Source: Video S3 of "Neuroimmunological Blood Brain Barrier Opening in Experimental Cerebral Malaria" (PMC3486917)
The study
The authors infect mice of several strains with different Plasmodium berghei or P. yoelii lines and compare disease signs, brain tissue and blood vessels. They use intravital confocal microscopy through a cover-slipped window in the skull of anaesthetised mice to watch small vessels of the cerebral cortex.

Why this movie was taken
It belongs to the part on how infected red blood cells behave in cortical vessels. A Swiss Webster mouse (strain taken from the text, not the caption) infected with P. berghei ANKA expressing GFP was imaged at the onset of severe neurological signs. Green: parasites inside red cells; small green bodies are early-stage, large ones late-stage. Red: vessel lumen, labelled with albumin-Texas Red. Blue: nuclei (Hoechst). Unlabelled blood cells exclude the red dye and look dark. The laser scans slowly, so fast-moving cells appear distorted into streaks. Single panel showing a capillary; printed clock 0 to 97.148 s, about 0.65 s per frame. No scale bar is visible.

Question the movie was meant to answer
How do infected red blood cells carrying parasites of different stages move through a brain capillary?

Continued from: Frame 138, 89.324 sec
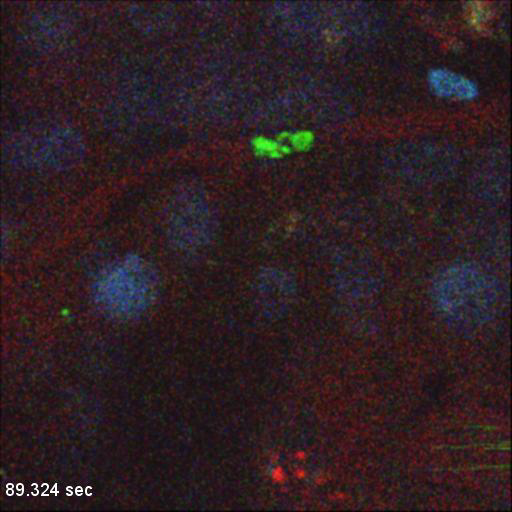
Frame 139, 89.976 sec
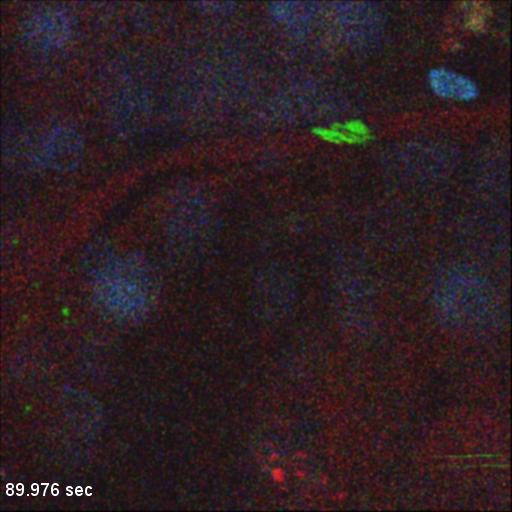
The lobed parasitised cell is sliding on down the capillary toward the compact nucleus and is probably gathering speed. It advances about one of its own lengths in this 0.65 s, against about three quarters in the last, while the nucleus stays in place. That is several times faster than the two rods crept on average, so this cell has been slowed here without being held.

Its outline was sharp one frame ago, but its GFP bodies are now drawn into parallel slants, with the later-scanned side shifted forward. The shear suggests that it was moving faster than its average when scanned, as the first late-stage cell was on release. It has also reached about the point in the branch from which the earlier slowed cells leapt.

Its trailing and leading bodies keep their order and the group is no longer overall, so they travel as one unit. That fits one host cell holding several parasites or a segmenting parasite, though tightly joined cells are not excluded.

A cell that glides and then accelerates fits drag that eases along this stretch, from a tight fit or weak contacts, better than a firm bond snapping. Albumin-labelled plasma refills the lumen behind it, so no block remains there.

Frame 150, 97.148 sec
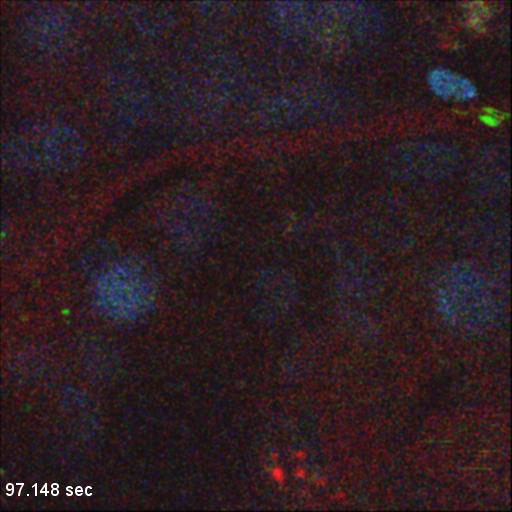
The lobed cell has gone from view by 90.6 s, having leapt at least three of its own lengths in 0.65 s, so it did not lodge in this branch. A small GFP dash at the bend at 92.6 s is gone by 93.2 s, probably a rapid passage of uncertain stage. A GFP body at the upstream end at 94.5 s disappears within 0.65 s, by an unknown route.

At 96.5 s another parasitised cell lies sharply outlined just past the bend, as each slowed cell did on first sighting. It carries two GFP bodies, one ring-like, so it probably holds two parasites. The GFP group now past the compact nucleus is probably the same cell, carried about six times its GFP length in 0.65 s. It is split into a compact body and slanted strands, so it was moving when scanned. This cell paused, if at all, for about a second, so braking there ranges from momentary to many seconds.

Over the movie, this capillary stays open: plasma fills it, some infected cells brake past the bend, creep and leap, many others pass quickly, and none arrests in view. A fixed tight or weakly adhesive stretch acting on some cells fits best, while pressure changes are not excluded. The small GFP bodies upstream stay put, outside this flow.

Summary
A cortical capillary carries blood cells in single file, so each cell's fit, stiffness and wall contacts help set its speed. Albumin-Texas Red fills this lumen throughout, so it stays open to plasma in a mouse with severe neurological signs. Most parasitised cells shoot through: GFP is caught in the lumen in single frames some thirty times, especially from 40 to 64 s, with slants that imply crossing the visible branch in about a quarter of a second or less. A few behave differently. A rod-shaped red cell filled by a large parasite enters at 5.9 s, brakes just past the bend, creeps until 11.1 s, surges and leaves by 12.4 s. A second creeps from 32.6 to 35.9 s, leaps, brakes and leaves by 37.8 s. A smaller, lobed, probably multiply infected cell is held longest, from 65.2 s, leaps after 80.2 s, slows again at the exit and is gone by 84.8 s. Another lobed cell slides through from 88.7 to 90.0 s. While the longest hold lasts, no other infected cell is seen in the branch and few dye-free gaps cross it, yet the neighbouring vessel streams on. No cell lodges in the visible lumen.

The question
The movie answers this partly. Cells filled by large parasites can be strongly but temporarily slowed, yet others with large GFP signals cross quickly (47.6, 48.2, 52.2, 53.5 s), so size alone does not dictate crawling. A lobed cell with about a third of a rod's GFP area was held longest, so several parasites in one cell may matter as much as one big one. In the study's Video S6, with *P. yoelii*, cells with mature or multiple parasites likewise travel slowly and the other cells in that capillary slow with them. Small GFP signals were seen only in passing, consistent with early stages moving freely, but scan distortion leaves their stage uncertain. The evenly filled rods could be large trophozoites or sexual stages; GFP alone cannot tell. The movie shows no lasting arrest in this one branch, and cannot show the cause of slowing or what happens downstream.

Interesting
1. Slowed cells brake and let go at the same places. All are first seen sharp just past the bend, where the lumen narrows to about half to two thirds of its width on either side between two dye-excluding bodies. The two rods and the longest-held cell leap when their fronts reach nearly the same point, and the second lobed cell speeds away close by. This favours a fixed feature of the vessel, a tight stretch or a weakly adhesive patch, over chance pressure changes. Confidence is good for the place, low for the cause. Test: line-scan velocities with endothelial and pericyte labels, adhesion blockade, and stiffness measurements by stage.

2. One restrained cell seems to slow the whole branch: traffic disappears during the longest hold and returns as soon as the cell leaves. The cell could be the plug, or low driving pressure could slow everything. In awake mice, brief capillary stalls sharply lower local oxygen (PMC12340613), so even passing hold-ups could matter. Test: fast line scans and oxygen sensing upstream and downstream during holds.

3. Two small GFP bodies outside the flow move only with the tissue, and from 65.2 s a third wavers beside the upstream wall. They could be parasites held in another vessel, phagocytosed material or autofluorescent debris. Confidence is high that the first two are immobile, low about what any of them is. Test: z-stacks, spectral imaging, macrophage labels and GFP-negative parasite controls.

